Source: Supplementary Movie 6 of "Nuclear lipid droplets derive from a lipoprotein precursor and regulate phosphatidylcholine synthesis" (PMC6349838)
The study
The authors ask where the lipid droplets (LDs) found inside hepatocyte nuclei come from and what they do. They use human hepatocarcinoma Huh7 cells loaded with oleic acid, and test the role of microsomal triglyceride transfer protein (MTP), which makes LDs in the ER lumen.

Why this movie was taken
To follow LDs in the nucleoplasm in live cells tracked from before to after mitosis. Huh7 cells were preincubated with oleic acid for 24 h and filmed in the same medium, without (left, "− MTPi") or with (right, "+ MTPi") the MTP inhibitor BAY 13-9952 (1 µM). Red (display colour): EGFP-NLSx3-HPos, an LD-binding marker carrying nuclear localization signals, designed to show nucleoplasmic LDs. Green (display colour): histone H2B-mCherry, chromatin. Spinning disk confocal, 2 min intervals; printed clock from -120 to 448 min. The zero point is not stated for this movie; in a companion experiment it is entry into metaphase. Scale bar 10 µm.

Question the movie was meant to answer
What happens to nucleoplasmic LDs before, during and after cell division, and does MTP inhibition make any difference?

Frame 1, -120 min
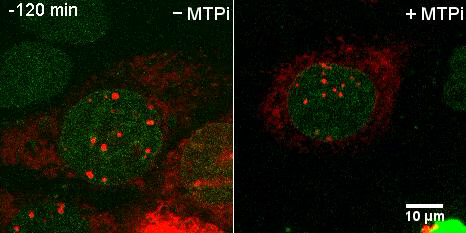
Both Huh7 cells are in interphase, storing oleic acid as neutral lipid, and both already carry lipid droplets within the nuclear outline. H2B-mCherry fills each large, rounded nucleus evenly, with no condensed chromosomes, so the envelope is presumably intact. EGFP-NLSx3-HPos gathers into roughly ten compact spots over each nucleus. The untreated cell's are mostly larger, about 1-2 µm, but one cell per condition cannot show a drug effect. Spots at the nuclear rim could lie in the envelope or its infoldings rather than in the nucleoplasm.

Despite its localization signals, the marker also labels a perinuclear, mesh-like cytoplasmic pool, probably ER membrane and small droplets. Neighbouring cells express it at very different levels.

Droplets normally form in the ER membrane and bud into the cytosol. Hepatocytes also use MTP to load lipid into the ER lumen, supplying apoB lipoproteins for secretion. The nuclear envelope is continuous with the ER, so luminal lipid could reach the nucleus that way. Alternatively, cytoplasmic droplets could be trapped when the envelope reforms after mitosis. Division will test this: the barrier opens, existing droplets may be lost or re-enclosed, and any later reappearance in an intact nucleus, with or without MTP activity, will point to their source.

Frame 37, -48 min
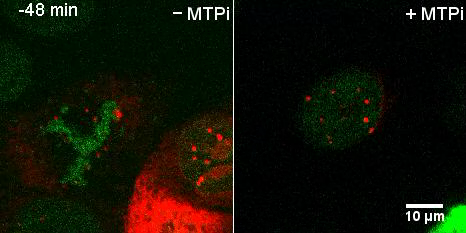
The untreated cell has entered mitosis, whereas the MTPi-treated cell is still in interphase. Until about -68 min the untreated cell's droplets largely kept their arrangement as the nucleus drifted, which suggests they were held by surrounding chromatin or attached to the envelope. H2B was still spread through a rounded nucleus at -60 min. By -54 min the chromosomes had been drawn into a compact three-armed figure, so condensation took only about six minutes; congression to one plate is not complete at -48 min. The envelope, though unlabelled, has almost certainly broken down.

Several droplets survive this. At -54 and -52 min some still overlie the compacting chromosomes, but by -48 min most lie at the arm tips and edges or between the arms. Compacting chromatin probably squeezes them out, and nothing now separates them from cytoplasmic droplets. The Y shape suggests a tripolar spindle, common in hepatoma cells, though a prometaphase array could look similar; anaphase will tell.

In the treated nucleus, the spots in view fell to about five within about ten minutes, then rose to about eight. Perinuclear signal dropped steeply alongside the first change, so a focal shift is likelier than droplet loss and regrowth.

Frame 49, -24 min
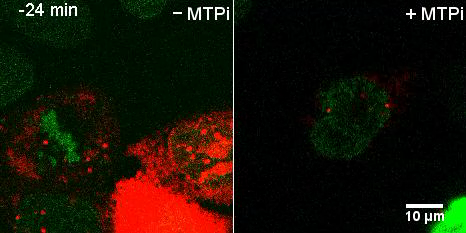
The untreated cell is gathering its chromosomes onto what looks like a single metaphase plate. The Y persisted to about -40 min; by -38 min one straight bar had formed while the other two arms, one on each side of it, thinned and broke into small H2B-positive pieces, a few of which are still off the plate. This weakens my tripolar suggestion: extra poles may have clustered, or this was slow congression with chromosomes delayed near both poles, although an arm tilting out of focus could look similar.

Droplets remain compact. Some stayed beside arm tips, but one separated from the chromosomes by -38 min, and several now lie in cytoplasm well away from the plate. Former nuclear droplets are probably mixing with the cytoplasmic pool. The marker brightens in neighbours too by -24 min, so this is not mitotic.

The treated nucleus keeps a distinct boundary but becomes indented, slightly smaller and coarser in texture, perhaps approaching prophase. Its visible droplets drop from about eight to two or three; as the nucleus is also reshaping, they may simply have left focus.

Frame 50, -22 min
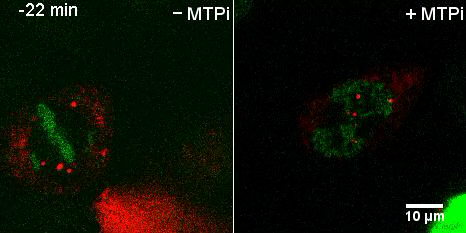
Both cells are now in mitosis. The untreated cell is in a metaphase-like state, with most chromosomes aligned in one straight, narrow plate. At least two H2B-positive pieces remain off it, one on each side, so congression looks incomplete; such chromosomes would normally sustain the spindle checkpoint and delay anaphase. The flat neighbours almost vanish while this cell stays sharp, so the optical section has probably moved up through a rounded mitotic cell.

This level shows a marker-poor zone around the plate, bordered by the cytoplasmic pool. The spindle probably fills it and excludes ER and large droplets. Several droplets lie at its edge, including a group near one plate end, but individual droplets cannot be matched across the focal jump.

The treated nucleus has lost its smooth, even interior: within two minutes its H2B has drawn into clumps and strands in two groups around a dark cleft, covering about a third less area. This is late prophase or early prometaphase, so its envelope is probably opening about now. About four droplets are visible, in the gaps between the clumps or at their edges, so at least some of those missing at -24 min had only left focus.

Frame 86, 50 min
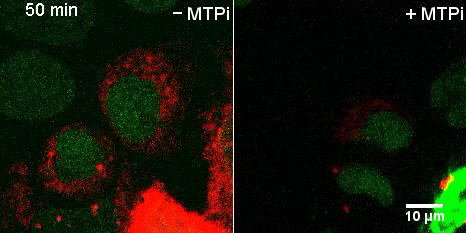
Both cells have divided and are rebuilding interphase nuclei, so far with no clear droplet inside any of them. In the untreated cell, off-plate pieces were seen until about -4 min and not afterwards; the plate held to 8 min, chromatids were parting at 10-12 min, and two masses were in view by 20 min, making a tripolar division unlikely. The treated cell took longer to reach a plate after it, aligning most chromosomes by about -6 min with a few pieces still off it to about 2 min; it entered anaphase at about 16 min and had two separate sets at 18 min.

The treated cell's droplets clustered at the plate ends rather than within the chromosomes. About three then travelled with one chromatid set, overlying it at 16-20 min before fading from view, so a few droplets were close enough to be caught by a reforming envelope. At 50 min, droplets in view lie beside or at the rims of the nuclei, while H2B spreads and the nuclei enlarge. Close chromatin packing and reforming envelopes probably excluded most droplets, though out-of-plane ones could be missed. The NLS marker has not visibly filled the new nuclei, probably because membranes and droplets retain it. MTP inhibition makes no evident difference yet.

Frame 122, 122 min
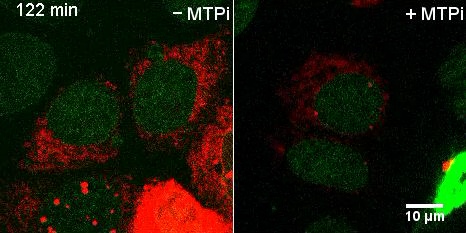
All four daughter nuclei are expanding into interphase form, and the untreated pair still shows no clear internal droplet. The treated nuclei lose their compact, curved shapes and the longer one reaches about 22 by 12 µm, while H2B-mCherry becomes dimmer and more even, as expected from chromatin decondensation, nuclear import and flattening. A neighbouring untreated nucleus shows a stable group of droplets from about 82 min, probably brought into view by focus. Similar droplets should therefore be detectable in the daughters if they lie in this plane.

In the treated pair, one daughter has a compact spot about 2 µm inside its nuclear outline from 76 min, with H2B around it, and two or three more on its rim. The inner spot fades at 90-94 min and is back in the same place by 98-122 min, probably through focus. It could be a droplet enclosed at mitotic exit, one formed early despite MTP inhibition, or one in an envelope infolding. So far the treated nucleus, not the untreated ones, has the best candidate for an internal droplet.

H2B-positive bodies, the larger 4-5 µm across, persist beside the untreated nuclei from about 74 min, one after a nuclear protrusion at 62 min. They are probably micronuclei or nuclear lobes, perhaps from the earlier misaligned chromosomes.

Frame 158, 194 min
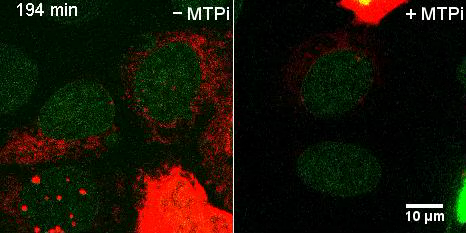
The untreated pair is starting to regain nuclear droplets, in one daughter only and still sparsely. Its more strongly labelled nucleus had no convincing internal spot at 122 min; the first faint EGFP-NLSx3-HPos foci appear over its chromatin at about 160-166 min, about three are there at 174-182 min, and one near the centre stays recognisable from about 176 to 194 min, though fainter at the end. This is about two and a half hours after chromosome separation. If they are intranuclear, that delay fits new formation, perhaps from the inner nuclear membrane or luminal lipid, better than trapping of large droplets at envelope closure. They are still faint enough to be an envelope infolding or a droplet newly in focus. The neighbouring interphase nucleus keeps its much larger droplets, so established ones persist for hours.

In the treated pair, one daughter keeps the single spot 1.5-2.3 µm inside its outline, flickering but always in the same place relative to the nucleus, while its rim spots dwindle. It has therefore not multiplied in about two hours. Its sister shows none, but has almost no detectable marker, so its absence says little about MTP. A presumed micronucleus persists beside an untreated daughter.

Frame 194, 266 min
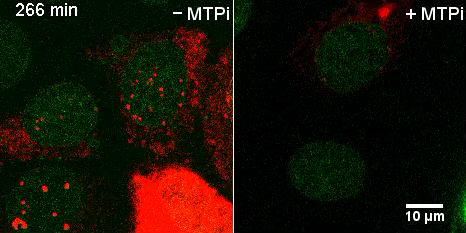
The untreated daughters are now repopulating their nuclei with droplets, so the tentative foci of my last note look real. In the more strongly labelled daughter, two or three EGFP-NLSx3-HPos spots at 194 min become about six to eight by 214 min, eleven by 230 min and twelve to fifteen by about 246 min, then level off as they brighten. Its sister follows later and more weakly, with two from about 202 min and about four by the end. A focal shift is less likely because the rise is steady and the neighbour's established droplets stay sharp throughout.

Both nuclei kept a continuous outline, so large cytoplasmic droplets could hardly have entered. Probably lipid made in or delivered through the nuclear envelope is seeding new droplets. Alternatively, tiny droplets trapped at mitotic exit are growing, or gaining marker as it is imported. Some spots could still sit in envelope infoldings.

The treated daughter with detectable marker shows no such wave. Its one inner spot stays 1.7-2.2 µm inside the outline to about 210 min, then comes to lie at the edge by 226 min, perhaps as the nucleus turns, and afterwards only rim spots are seen. One droplet against a dozen fits a need for MTP in making many, but its weaker marker and its sister's near absence of signal limit the comparison.

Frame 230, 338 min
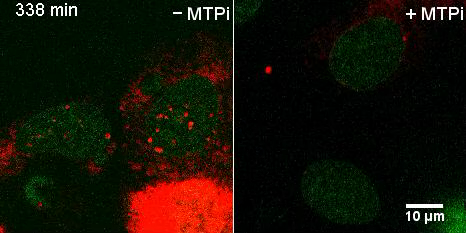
The untreated daughters are keeping their new nuclear droplets, and the fast rise in number has ended. The more strongly labelled nucleus dips briefly at 278 min, probably through focus, then returns to roughly 10-15 spots. A few now look larger or brighter, which would fit continued lipid filling, though clustering or marker recruitment could do the same. Two droplets at its lower edge lie side by side, about 1.5 µm apart, from about 276 min and stay so without merging. Several others also hold similar relative positions as the nucleus drifts, suggesting chromatin or the inner nuclear membrane restrains them. Its sister keeps fewer, fainter spots, its brightest at the rim.

The neighbour with large droplets enters mitosis: its H2B is even at 274 min and compacted by 278-280 min. Its droplets crowd along the condensing chromosomes to 284 min, then leave view; H2B forms a band from about 290 to 318 min and a small C-shaped mass by 332-338 min, probably one daughter. As in the followed cell, large nuclear droplets lose their own compartment at division.

The treated nuclei now have no spot clearly inside, only intermittent rim spots. Their cytoplasmic marker in view has become even weaker, so this supports a need for MTP only modestly.

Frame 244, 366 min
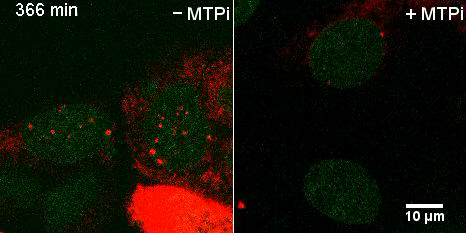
The untreated daughters are holding their nuclear droplets about six hours after metaphase, with no clear further burst of formation. In the more strongly labelled nucleus, a different set of droplets comes into view at 356 min, but much of the earlier pattern is back by 358-362 min. That is a change of focal depth rather than turnover. It suggests that droplets occupy several levels of the nucleus and stay put, probably restrained by chromatin or by inner-membrane infoldings. The roughly ten spots at 366 min are therefore no evidence of loss. The sister shows about six or seven, perhaps a slow gain, though focus contributes.

The neighbour is completing its division: its C-shaped H2B mass broadens from about 342 min, and two dim, evenly filled nuclei lie there by 366 min. Neither shows a clear internal droplet at this level, although the nucleus before division held several large ones. That repeats the loss seen in the followed cell, with the reservation that these nuclei are faint and the plane has moved.

In the treated pair, one spot follows the upper nucleus's rim, probably tethered to the envelope or adjacent ER, with a fainter one at the opposite edge at 362-366 min; none is convincingly internal. The other nucleus still lacks detectable marker, so it remains uninformative.

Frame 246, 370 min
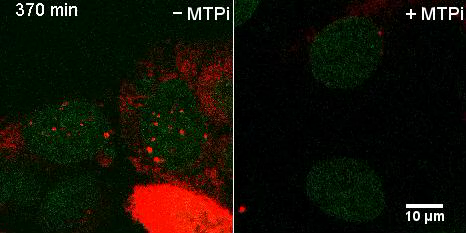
The untreated daughters are holding their nuclear droplets, and neither forms new ones nor visibly loses any over these four minutes. In the more strongly labelled nucleus, about ten EGFP-NLSx3-HPos spots shift together by about 1 µm and keep their spacing. This supports restraint by chromatin or inner-membrane infoldings, since freely diffusing droplets would probably have rearranged. The two brightest lie at the chromatin edge, so they could be in the envelope or adjacent cytoplasm rather than the nucleoplasm.

The sister's inner spots also keep much of their arrangement, while its bright rim spot shifts in the opposite direction, perhaps because the nucleus is turning or because that droplet lies outside. All untreated signal disappears at 368 min and returns by 370 min with the same pattern, so that is a lost exposure, not biology.

The treated nuclei are unchanged: one rim spot stays with the upper nucleus, and none is convincingly internal. This adds little to the MTP comparison.

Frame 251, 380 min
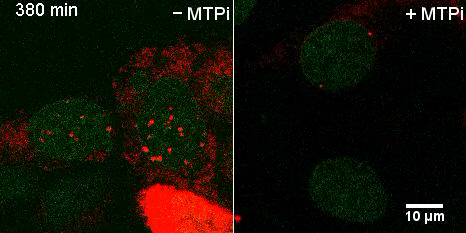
The untreated daughters are keeping their nuclear droplets, with no sign of a new wave of formation. In the more strongly labelled nucleus, several droplets brighten or appear together between 370 and 372 min. This abruptness fits a small focal change better than synchronous growth. The main ones then hold almost the same spacing to 380 min, again suggesting that chromatin or inner-membrane infoldings restrain them.

The pair at this nucleus's lower edge, side by side since about 276 min, is again plainly two-lobed from 372 min and still is at 380 min, with its centres 1.7-1.9 µm apart. They remain in contact without merging after about 100 minutes, since fusion should leave one rounder, larger droplet. The sister keeps about six spots, including the rim one.

In the treated pair, the upper nucleus drifts about 2-3 µm and its rim spot moves with it, supporting attachment to the envelope or adjacent ER. The fainter spot at the opposite edge is visible again from 376 min, perhaps through focus. Neither is convincingly internal, so the MTP comparison is unchanged.

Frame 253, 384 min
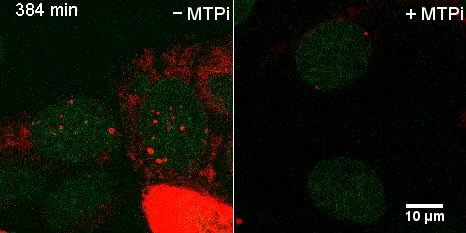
The untreated daughters probably still hold their nuclear droplets, although a different set is now in view. In the more strongly labelled nucleus, spots toward the side away from the sister disappear or dim while a small pair appears near the opposite edge. The sister's pattern also changes, and the surrounding nuclei and cytoplasm alter in the same step, just after a lost exposure at 382 min. A new focal depth therefore explains this better than droplets dissolving and forming within four minutes.

The two touching droplets at the lower nuclear edge remain an elongated, two-lobed body rather than rounding into one, which favours contact without completed fusion.

In the treated pair, the upper nucleus drifts about 1 µm and both rim spots move with it, so the fainter one is probably also attached to the envelope or adjacent ER. Its dimming as nearby cytoplasmic marker fades is not evidence of loss. The MTP comparison is unchanged.

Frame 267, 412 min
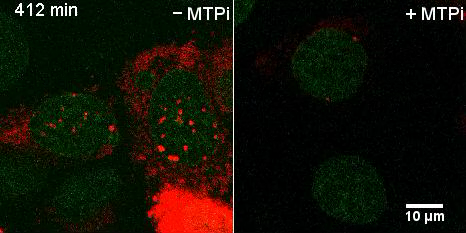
The untreated daughters are keeping their established nuclear droplets, with no clear growth, loss or fusion. In the more strongly labelled nucleus, about 15 spots are visible from 388 min. Another set replaces them at 402 min, most of the original pattern is back at 404-406 min, the second set reappears at 408 min, and the original returns at 410-412 min, although the nucleus has drifted about 2 µm. The sister's pattern changes and returns in the same steps, so the focal plane moved. Droplets therefore occupy at least two levels and hold their places at each, probably restrained by chromatin or inner-membrane infoldings. The touching pair at the lower nuclear edge also returns still elongated, more than two hours after the two droplets were first seen side by side, so fusion remains unlikely.

In the treated pair, the upper nucleus drifts 2-3 µm and both rim spots shift around its edge in the same direction. The nucleus is probably rotating, carrying droplets attached to its envelope or adjacent ER. Neither treated nucleus has a convincing internal droplet, but their marker remains too weak to strengthen the MTP comparison.

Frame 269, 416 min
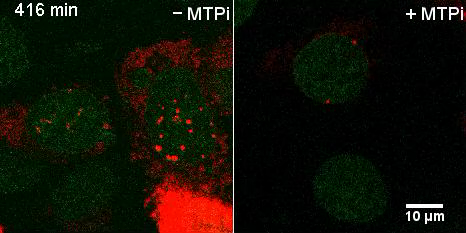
The untreated daughters are keeping their nuclear droplets in place, with no formation, loss or completed fusion over these four minutes. In the more strongly labelled nucleus, nearly all of the roughly 15 EGFP-NLSx3-HPos spots shift together by under 1 µm and keep their spacing, despite a lost exposure at 414 min. That again points to restraint by chromatin or inner-membrane infoldings. The touching pair at the lower edge is still elongated and lobed, so its droplets have not merged into one.

The sister nucleus moves about 1-1.5 µm, carrying its fainter inner spots and its rim spot in the same direction. This weakens my 370 min suggestion that the rim droplet might lie outside; attachment to the envelope or adjacent ER now seems likelier.

In the treated pair, the upper nucleus drifts about 1 µm and both rim spots follow, this time without obvious rotation. Neither nucleus shows a convincing internal droplet, so the MTP comparison is unchanged.

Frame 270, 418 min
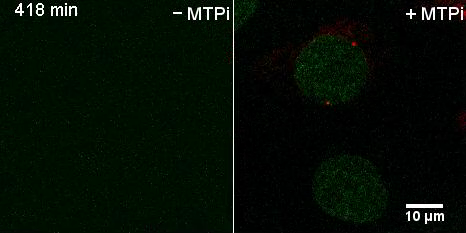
The untreated daughters cannot be assessed at 418 min. Chromatin, nuclear droplets and even the very bright neighbouring cell all vanish together within two minutes, leaving uniform background. No cellular process would remove H2B-mCherry and EGFP-NLSx3-HPos from every cell at once, so this is another lost exposure, like those at 368, 382 and 414 min. The droplets were held in place at 416 min and returned in the same pattern after earlier gaps, so they are probably still there, but this frame neither adds to nor weakens the case for restraint.

The treated pair did not visibly change. The upper nucleus has almost stopped drifting, and its two rim spots keep their places on its edge, which is compatible with attachment to the envelope or adjacent ER but tests it little without movement. Neither nucleus shows a convincing internal droplet, and the lower one still lacks detectable marker, so the MTP comparison is unchanged.

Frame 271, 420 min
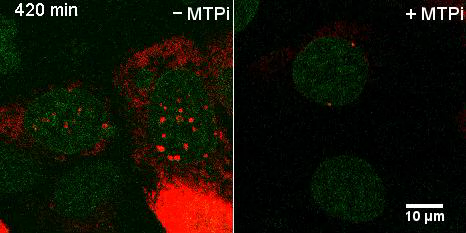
The untreated daughters still hold their nuclear droplets, so the blank at 418 min was a lost exposure, as suspected. The more strongly labelled nucleus again shows roughly 13-15 EGFP-NLSx3-HPos spots, close to its count at 416 min. Dissolving and rebuilding that many droplets within minutes is implausible, given that this population took over an hour to form.

The touching pair at the lower nuclear edge is sharp enough to show two separate bodies side by side, about as far apart as when they were first seen together. This strengthens the case for contact without fusion, probably because each droplet keeps its own phospholipid and protein coat. One droplet near the centre looks faintly ring-like, as expected if the marker coats a lipid core, but it is too small and noisy to be sure. The sister keeps about half a dozen faint inner spots and its brighter rim spot.

In the treated pair, the upper nucleus keeps its two rim spots and neither nucleus shows a convincing internal droplet, so the MTP comparison is unchanged.

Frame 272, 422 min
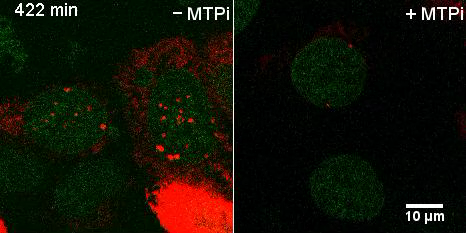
The untreated daughters are keeping their nuclear droplets, with no clear formation, loss or fusion over these two minutes. In the more strongly labelled nucleus, about a dozen EGFP-NLSx3-HPos spots hold nearly the same spacing. One small spot appears toward the upper edge while two on the opposite flank fade or vanish. The sister's inner pattern also changes and a spot appears at its upper rim, so a slight focal shift explains this better than turnover. The touching pair at the lower nuclear edge still shows two bodies.

The central droplet I called faintly ring-like at 420 min now looks like two or three small spots close together, so it was more likely a cluster, perhaps droplets sharing one chromatin-poor pocket or membrane infolding.

In the treated pair, both nuclei shift by about half a micrometre and the upper one's rim spots follow. Neither shows a convincing internal droplet, so the MTP comparison is unchanged.

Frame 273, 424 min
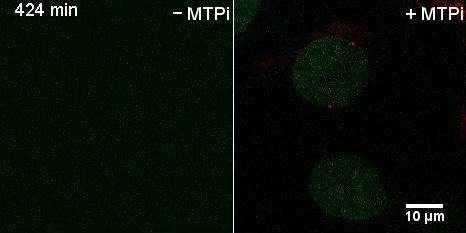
The untreated daughters cannot be assessed at 424 min: chromatin, droplets and the heavily labelled neighbour all disappear in one step. As at 418 min, this is a lost exposure rather than biology. About a dozen nuclear droplets were holding their spacing at 422 min and earlier patterns returned after such gaps, so they are probably still there, but this frame neither tests their stability nor shows whether the touching pair stays unfused.

In the treated pair, the upper nucleus shifts by about half a micrometre and both rim spots move the same way, a displacement too small to add much to the case for attachment to the envelope or adjacent ER. EGFP-NLSx3-HPos shows slightly more of the cytoplasmic pool alongside this nucleus, within its usual flicker. H2B-mCherry remains evenly spread in both interphase nuclei and no convincing internal droplet appears. The lower nucleus still lacks detectable marker, so the MTP comparison is unchanged.

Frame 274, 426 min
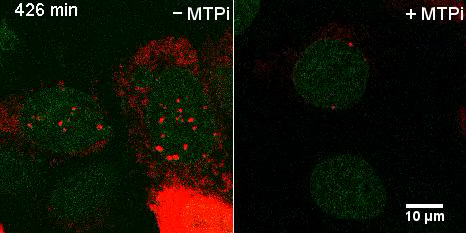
The untreated daughters still hold their nuclear droplets, confirming that 424 min was a lost exposure. In the more strongly labelled nucleus, roughly a dozen EGFP-NLSx3-HPos spots return in nearly the spacing seen at 422 min, again favouring restraint by chromatin or inner-membrane infoldings. The touching pair at the lower nuclear edge still shows two lobes, about two and a half hours after the droplets were first seen side by side, so they remain unfused. The central group again resolves into small neighbouring spots, supporting a cluster rather than a single ring-like droplet. The sister keeps about half a dozen spots, including its brighter one near the rim.

In the treated pair, the upper nucleus moves by well under 1 µm and keeps both rim spots. They look somewhat brighter than at 424 min while nearby cytoplasmic marker is unchanged; droplets this small flicker with slight focal changes, so this is not evidence of growth. Neither nucleus shows a convincing internal droplet, and the MTP comparison is unchanged.

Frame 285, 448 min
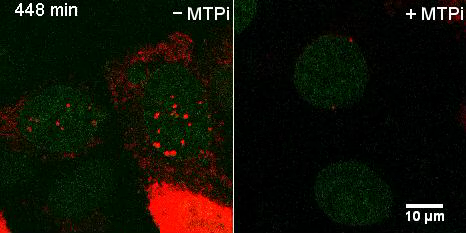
The untreated daughters end the movie still holding the nuclear droplets they gained after division. In the more strongly labelled nucleus, a different set of EGFP-NLSx3-HPos spots is in view at 430 min. The earlier arrangement returns in steps by 438-440 min, gives way to the second set again at 442 min, and is back from 444 to 448 min, with roughly a dozen spots. Focus therefore passed twice through a layered, stable population, probably restrained by chromatin or inner-membrane infoldings. One member of the touching pair dims or disappears with each switch, suggesting they lie at slightly different depths. Both lobes are back at the end, still unfused nearly three hours after they were first seen together. The sister keeps several spots, its rim spot now fainter.

In the treated pair, the upper nucleus's top edge moves outward about 1 µm with its rim spot while the opposite spot stays put, again fitting envelope or adjacent-ER attachment. That nucleus held at most one spot well inside its outline after mitosis, from about 76 to 210 min, and never gained a population like the untreated ones. Together this fits post-mitotic droplet formation in intact nuclei that depends largely on MTP, but one weakly labelled treated pair cannot establish that dependence.

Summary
In hepatocytes, oleic acid is stored as neutral lipid, and MTP loads part of it into the ER lumen, which is continuous with the nuclear envelope. Before division, both Huh7 cells carried ten or more EGFP-NLSx3-HPos spots over interphase nuclei (-120 min). The untreated cell condensed its chromosomes at about -58 to -54 min and the treated cell at about -22 min. Droplets were mostly pushed to the edges of the packed chromatin, presumably mixing with cytoplasmic ones once the envelope opened. Anaphase began at about 10 min (untreated) and 16 min (treated), where about three droplets travelled with one chromatid set.

The new untreated nuclei expanded with no clear internal droplets through 122 min, so most old droplets were probably excluded. Faint foci appeared in one untreated daughter at about 160-180 min and rose to twelve to fifteen by about 246 min; its sister gained fewer, later. These droplets then largely held their places to 448 min, several apparent changes being focal. One treated daughter kept a single spot about 2 µm inside its outline from 76 to about 210 min, then only rim spots. Lipid entering through the intact envelope is the likeliest source, but growth of tiny trapped droplets remains possible.

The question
The movie answers partly. For the untreated cell the sequence is fairly clear: droplets over the nucleus at -120 min, mostly outside the chromosomes in mitosis, no clear ones inside at 50-122 min, and many again from 214-266 min, still present at 370 and 448 min. A dividing untreated neighbour also lost its large droplets from view (278-366 min). This favours formation after mitosis over re-enclosure of large droplets. The treated pair showed at most one inner spot and no later wave, consistent with a need for MTP; other work reports that MTP inhibition lowers nuclear droplet formation in Huh7 cells (PMC11077042). The one early treated spot could be an enclosed old droplet or lie in an infolding. However, this is one tracked cell per condition, the treated marker is weak or undetectable, and single planes cannot fully separate nucleoplasm from envelope infoldings. The 418 min blank on the untreated side is a lost exposure.

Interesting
1. Nuclear droplets keep their spacing as the nucleus drifts, and a touching pair stayed two-lobed from about 276 to 448 min. Chromatin or inner-membrane infoldings may tether them, perhaps through PML-II, proposed to link droplets to both (PMC8846306), and their coats may block fusion. Restraint is fairly sure, its cause is not. Fast 3D tracking with an inner-membrane marker, before and after chromatin loosening or PML-II depletion, would test it.

2. H2B-positive bodies, the larger 4-5 µm across, persist beside the untreated nuclei after misaligned chromosomes, and show no clear droplet. They are probably micronuclei, whose envelopes may lack the machinery or ER continuity for droplet formation. Confidence is low, given their size. Lamin and ER markers with induced micronuclei would test it.

3. Sisters differ: one treated daughter had almost no marker by 122 min, and the untreated ones gained unequal droplet numbers. Division may share marker or lipid-handling ER unequally, though focus or expression could explain it. Confidence is low. Volumetric imaging with a neutral-lipid dye and ER marker across many divisions would tell.

